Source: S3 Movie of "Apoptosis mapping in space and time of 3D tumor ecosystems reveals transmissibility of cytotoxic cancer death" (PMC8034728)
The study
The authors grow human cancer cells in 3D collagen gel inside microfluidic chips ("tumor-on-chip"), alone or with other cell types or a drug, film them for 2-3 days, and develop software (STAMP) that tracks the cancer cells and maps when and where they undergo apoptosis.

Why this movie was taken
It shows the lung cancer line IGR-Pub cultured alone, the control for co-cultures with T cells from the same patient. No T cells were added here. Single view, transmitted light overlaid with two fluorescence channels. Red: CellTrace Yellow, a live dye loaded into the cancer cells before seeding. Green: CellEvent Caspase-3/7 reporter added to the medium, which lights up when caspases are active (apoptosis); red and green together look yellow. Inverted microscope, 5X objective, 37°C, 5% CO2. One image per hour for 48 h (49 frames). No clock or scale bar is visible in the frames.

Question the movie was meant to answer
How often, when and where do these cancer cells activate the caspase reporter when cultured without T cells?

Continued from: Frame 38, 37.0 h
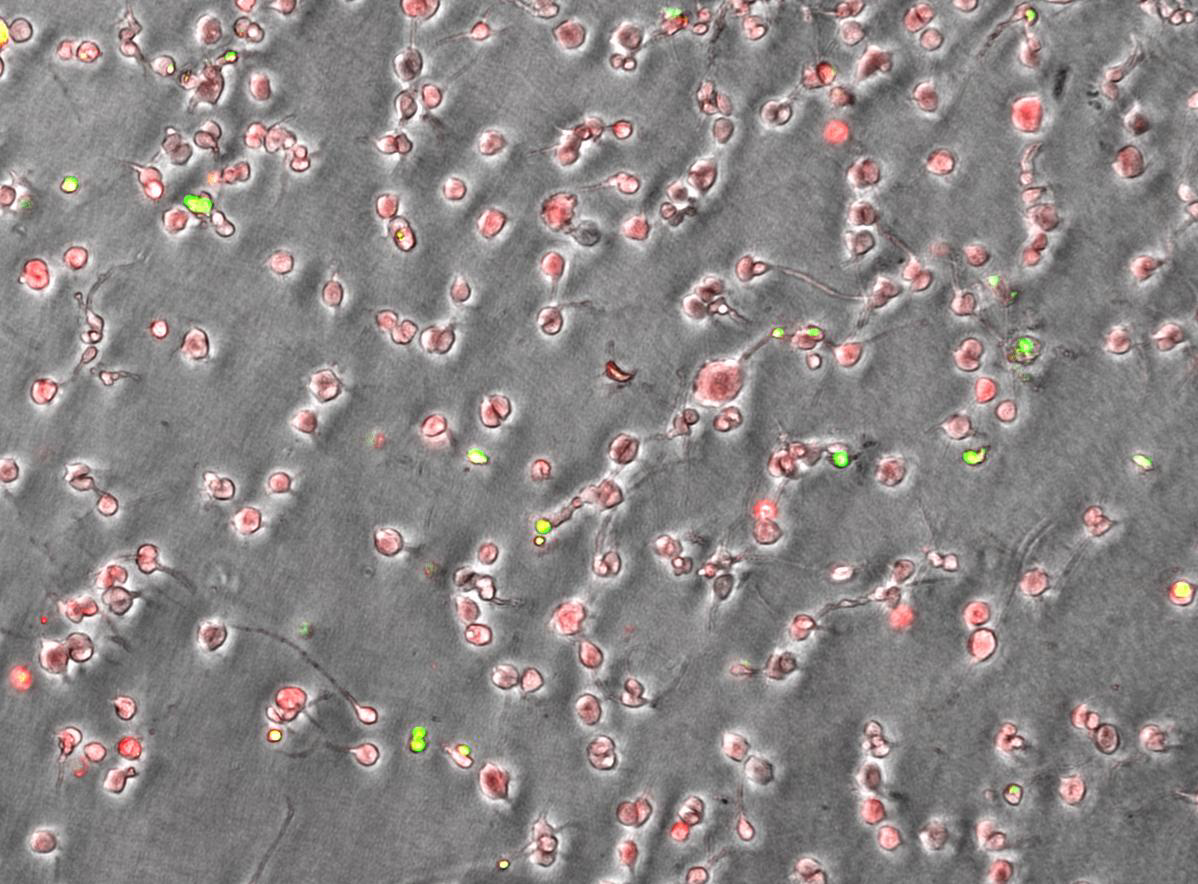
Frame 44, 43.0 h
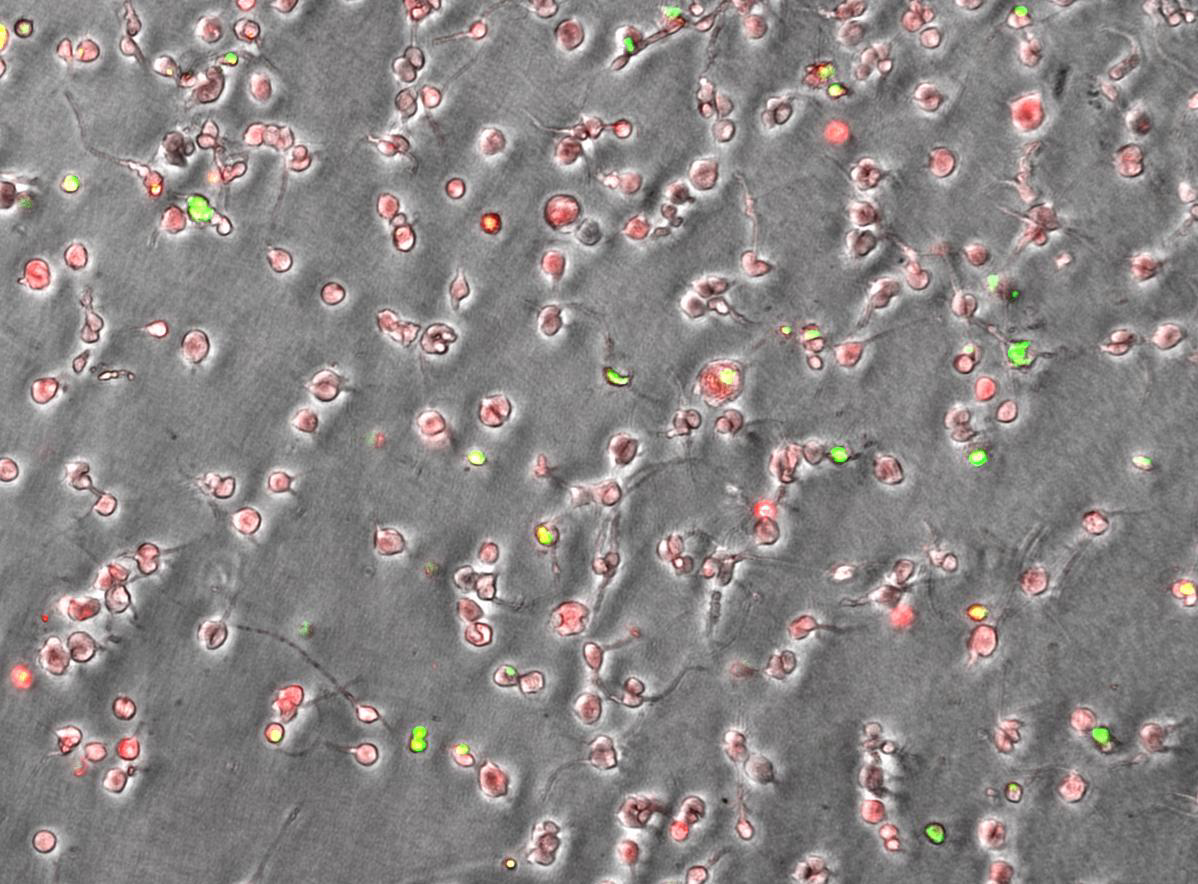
Apoptosis picks up again: ten to twelve cells become reporter-positive, the most in any six hours so far, so my view that death was not rising needs revising. Accumulating culture stress is a possible cause, but this many events in one field could still be chance.

The giant cell dies abruptly. It remains spread, with its process out, through 41 h, then rounds, darkens and concentrates CellTrace by 42 h. By 43 h the reporter marks a patch inside it, perhaps part of its chromatin. Its process had run toward the nearby corpses for more than 30 h before this, so contact alone did not kill it quickly.

The dense crescent left of it turns positive at about 39 h, as predicted. Two lower-right cells darken by 40 h and are clearly positive about an hour later; others turn positive near the upper edge, in the top-left corner and at right. A rounded cell in the upper left collapses at 43 h with a first trace of reporter.

Division also continues: at least two reporter-negative cells become pairs at about 40 h. Survivors stay motile: one reporter-negative cell above the giant withdraws its long process and extends another in a new direction by 41 h.

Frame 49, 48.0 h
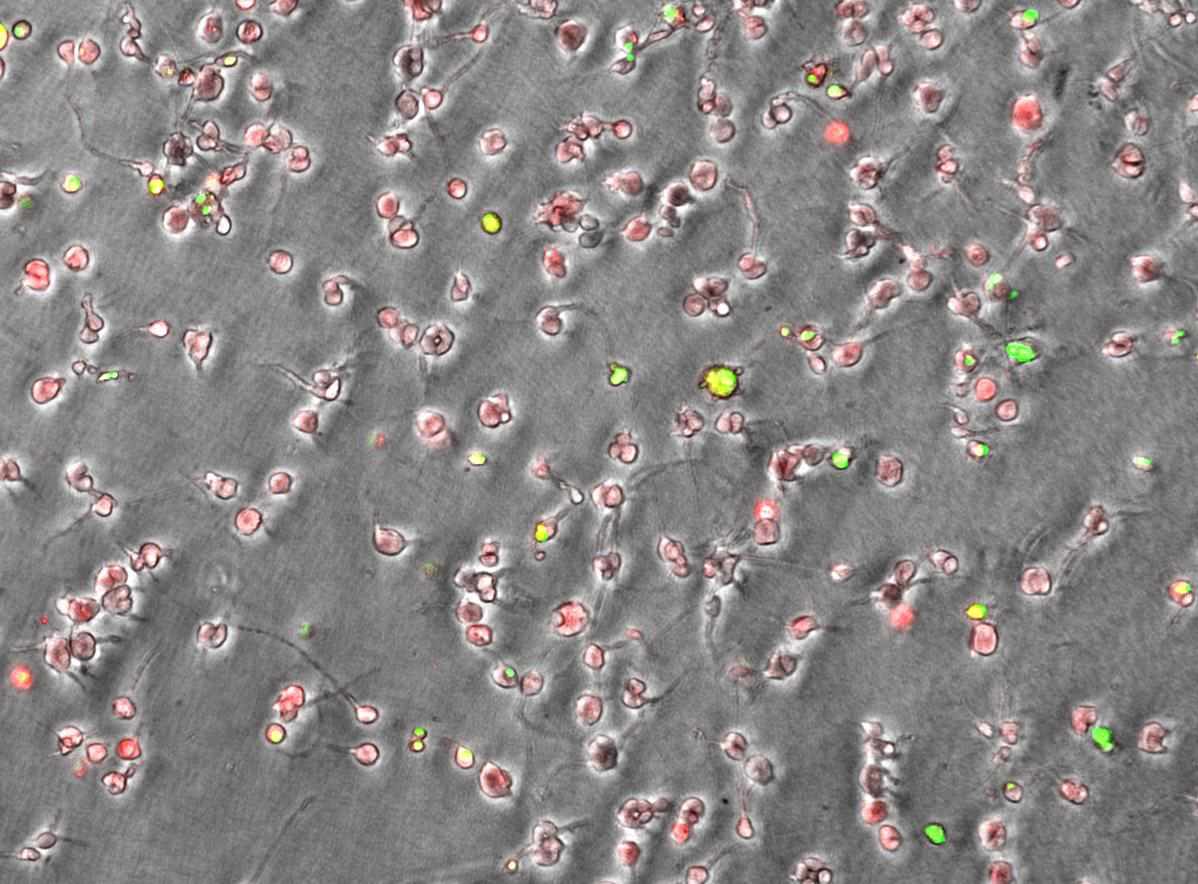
Apoptosis continues at about its usual low level rather than accelerating: roughly four cells become clearly reporter-positive or strengthen markedly, so the rise before 43 h may have been chance. The giant cell completes execution slowly. Its reporter patch spreads from 43 h to fill a shrinking, blebbing body by about 46 h, probably as cleaved dye accumulates across its large chromatin mass. The collapsed upper-left cell turns strongly positive within 1-2 h, as its earlier trace of signal suggested.

Older corpses fade. The two bright sister corpses at lower left shrink to small dots after 45 h, and the large upper-left corpse breaks into weak fragments, so the final frame again undercounts deaths.

Division persists to the end: at least three reporter-negative cells round and split in two at 44-45 h, so prolonged culture has not arrested the whole population. A large cell above the centre, smooth and round from 43 h, turns ragged and lobed at 47 h without reporter. A prolonged mitosis that ends abnormally would fit, but early apoptosis or respreading remains possible. Other reporter-negative cells elongate or extend new processes. By my running tally, roughly 40-45 deaths occurred over 48 h without T cells, mostly scattered, while most cells survived.

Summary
IGR-Pub cells gripped the collagen, divided throughout, and lost a minority to apoptosis. At 0 h they were mostly round, CellTrace-labelled and reporter-negative. By 8 h many extended processes, and survivors kept extending, retracting and branching them to 48 h. At least 40 reporter-negative cells rounded into smooth spheres and became two lobes or two cells within about an hour, the last clear ones at 44-45 h. Most are probably divisions, roughly as many as the deaths.

The first three or four cells became caspase-positive by 4 h and deaths continued at a low rate, with about eight between 25 and 31 h, ten to twelve between 37 and 43 h, and four in the last five hours. Typically a cell shrank, its CellTrace concentrated, and the reporter rose within 1-2 h and kept rising, probably as cleaved dye built up on condensing chromatin. Some corpses then lost signal; others stayed bright for most of the movie. The giant cell stayed spread to 41 h, rounded at 42 h, and filled with reporter by about 46 h.

Because no T cells were added, this death is background, perhaps from handling, culture stress or faulty division; its cause is not shown.

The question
The movie answers partly. I counted roughly 40-45 reporter-positive deaths among a little over 200 starting cells in 48 h, near 0.4% of starting cells per hour. Activation began within 4 h and recurred throughout, without a clear sustained rise; the 25-31 h and 37-43 h increases may be chance. Deaths were scattered, with occasional close pairs and no general spread to neighbours, although in one sister pair the second cell died about eight hours after the first while wrapped around it. The 0 h frame shows the negative start; 8, 25, 37 and 48 h show isolated positive cells among negative survivors. In the companion movie with autologous T cells, reporter-positive spots at 48 h are over twice as many, though some may be dying T cells.

The count is approximate: corpses fade, weak signals and engulfed bodies are ambiguous, hourly frames limit timing, and the reporter misses caspase-independent death. One field without replicates cannot establish a typical rate or spatial randomness.

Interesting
1. Death sometimes followed division or ran in sister cells. A lower-left cell divided at 5-6 h and its daughters turned positive at about 16 and 24 h; an upper-left pair collapsed two hours after separating at 25 h. The events are clear, the cause is not: inherited state, mitotic damage or, in the first pair, contact. Sister leukaemia cells under vincristine also die at correlated times [PMC6303304]. Test with a chromatin label and lineage tracking, comparing sisters with unrelated neighbours.

2. Shrinkage preceded visible caspase signal by a variable lag: within 1-2 h in many cells, three to four in the crescent-shaped one, and about five in a small upper-left cell. One central cell shrank at 27 h, reported weakly to 34-36 h, then swelled and lost reporter while keeping CellTrace. It may have fragmented or recovered. Test with minute-scale imaging, a FRET caspase sensor, annexin V and a caspase inhibitor.

3. Corpse signal lasted about six hours in the isolated lower-left cell but over 40 h in the central one. Membrane rupture, DNA degradation or uptake by neighbours could explain this; one touching corpse came to lie within a living cell's outline. I am confident of the difference. Test with a membrane-impermeant DNA dye and a pH-sensitive corpse label.

4. The giant cell reached a process toward apoptotic cells from the first hours yet stayed spread until 41 h, which argues against rapid killing by contact. It may be polyploid and sensitive to stress, which is speculative. Test DNA content against survival in many cells.

